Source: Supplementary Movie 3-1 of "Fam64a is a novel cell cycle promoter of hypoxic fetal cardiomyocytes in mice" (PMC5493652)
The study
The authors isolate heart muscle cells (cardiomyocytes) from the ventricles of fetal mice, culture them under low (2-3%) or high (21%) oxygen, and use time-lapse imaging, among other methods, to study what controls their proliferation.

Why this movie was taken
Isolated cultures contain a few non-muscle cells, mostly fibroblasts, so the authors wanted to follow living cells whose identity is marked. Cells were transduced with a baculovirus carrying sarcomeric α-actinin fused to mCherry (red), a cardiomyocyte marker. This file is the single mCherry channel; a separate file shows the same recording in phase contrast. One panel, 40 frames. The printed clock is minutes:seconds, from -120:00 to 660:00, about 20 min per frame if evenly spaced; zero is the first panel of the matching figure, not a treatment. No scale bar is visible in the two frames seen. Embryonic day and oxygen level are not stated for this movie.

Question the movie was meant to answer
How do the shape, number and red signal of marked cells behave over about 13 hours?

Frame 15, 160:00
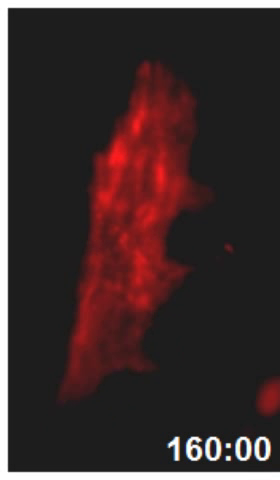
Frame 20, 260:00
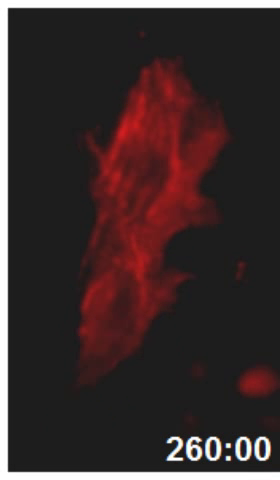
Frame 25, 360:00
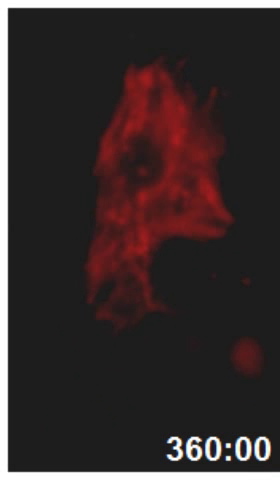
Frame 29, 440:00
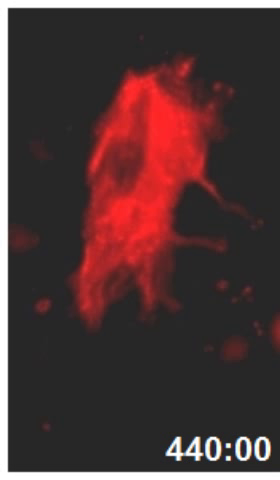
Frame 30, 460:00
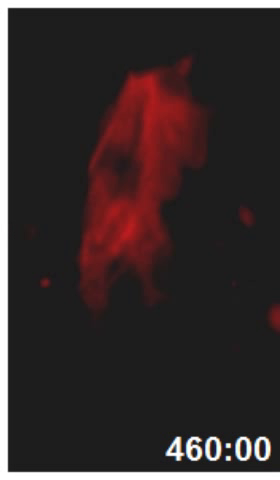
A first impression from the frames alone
Daughters re-extend to places where the parent had been anchored hours earlier. Seen: the sister's thin side process at 520:00-560:00 points to nearly the place held by the parent's flank spike from about 120:00 to 280:00. Her new broad process refills ground the parent's broad end left at about 300:00-360:00. The fan-shaped daughter's side spike at 520:00 lies close to the path of the upper long process seen at 440:00. At 480:00-500:00 this flank had been drawn in to a short corner, so the sister's process grew back. Known: in other adherent cells, retained adhesions and retraction fibres guide respreading after mitosis. Inference: a dividing cardiomyocyte may keep a spatial memory of its anchors, through residual adhesions, deposited matrix or contacts on the unlabelled neighbour. That could help myocytes divide without losing their place in the tissue. The notes describe these processes separately and do not link them across division.

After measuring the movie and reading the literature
Heart cell daughters refill their mother's old ground
In one recorded division of a fetal heart muscle cell, the two daughters spread mostly back over ground the mother had covered, a habit known from other cells, but a return to the mother's individual anchor points could not be told from chance.

The tests that would prove memory of anchors, namely an adhesion or matrix label, cutting of fibres, and more cells, cannot be run on these files. What follows rests on one division.

A labelled fetal cardiomyocyte rounds up at 480:00, is two cells by 500:00, and the daughters flatten again. The first reader proposed that they return to the mother's old anchors.

The return to her ground is real in this cell. Stage drift is negligible. Of the area gained from 500:00 to 560:00, 79% lay in the footprint of 100:00-280:00, against 47% for even outward growth and at most 67% for rotated outlines. Against the single outline at 440:00 the excess is smaller, 65% to 51%. The lower daughter refilled the place that the mother's broad end had left by about 360:00. On smooth ground more than 20 px away, places held only hours earlier were re-covered far more than places never covered; within 20 px, and at the first frame after division, old ground had little or no advantage of its own. Direction was not matched.

The return to single anchors is not shown. The lower daughter's thin process comes back within 7 px of the mother's flank spike, but 82% of that flank lies within 6 px of some earlier tip. The upper daughter's spike misses by 30 px, and another process of 440:00 was not re-used.

The phase partner, not used by the first reader, shows gaps opening on the right flank as the cell rounds, crossed by dark struts or wedges towards a neighbour. One dark band lies near y 275 at 440:00-500:00, where the thin process then grows. Traced closely, it is broken near the cell, is persistent at three of five columns, and such bands cover 10-30% of rows. It is a hint of a retained link, no more, and its owner is unknown.

I therefore read this as daughters filling a freshly vacated space, along the mother's long axis and between neighbours. Overlap is seen; every cause is untested. By eye, Movie 2 looks alike and Movie 1 does not regain a side corner.

Fig 2d shows these frames without comment on respreading, and Supplementary Fig 1 gives timing only. Daughters re-occupying the mother's footprint is established in other cells, and mitotic cells can strengthen adhesion to neighbours. My searches gave no cardiomyocyte measurement. This is one more, expected case.

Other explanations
1. Retraction fibre or retained neighbour link guides the thin process (about 0.35 for this process). For: dark band before regrowth. Against: broken trace, chance 10-30%, another band unused; owner of the strut unknown, as the dark wedge tapers from the neighbour's side.
2. Substrate mark left by the mother (about 0.2). For: old ground over 20 px away preferred to never-covered ground (0.75 v 0.02, frame 37; lower lawn 0.48 v 0.00). Against: old ground within 20 px only 0.26, no excess at frame 33, direction and division axis not matched, no label.
3. Chance for named tips: strong for the tips (82% coverage); does not account for area.
4. Neighbour's edge leaves only these directions (about 0.4 as sole cause). For: crowded right flank. Against: lower end faces open substrate.
5. Display or focus hides thin processes: cannot be excluded for very thin fibres; red is 0 there while the body is as bright as in frame 29.

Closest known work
Nearest, opened: PMC7614879. Same: daughters re-occupy the mother's footprint, retraction fibres give a memory of interphase shape, overlap measured by Jaccard in MCF10A cells. Differs: other cell type, many cells, perturbations. Left as new: only that one fetal mouse cardiomyocyte in a crowded culture shows the same area overlap.
Opened: PMC10104879, mitotic HeLa cells weaken matrix adhesion and strengthen adhesion to neighbours; no respreading sites. PMC8257581, migrating cells leave long-lived footprints that guide paths; no division. PMC7619237, elongated endothelial cells keep their shape in mitosis; here labelled processes withdrew.
Not opened, abstract only: PMC4467976, alpha-actinin disassembly in dividing rat cardiomyocytes.

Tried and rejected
Drift as cause. Tip matching as proof: rejected, 82% coverage. My earlier claim that one unbroken strut persisted through division: narrowed after tracing it. Rotated outlines alone: weak null for an elongated cell, so isotropic, interphase and free-ground comparisons were added. Movies 4-2 and 6-2 uninformative; 4-1, 5 and 6-1 unopened (limit of 5 reached).

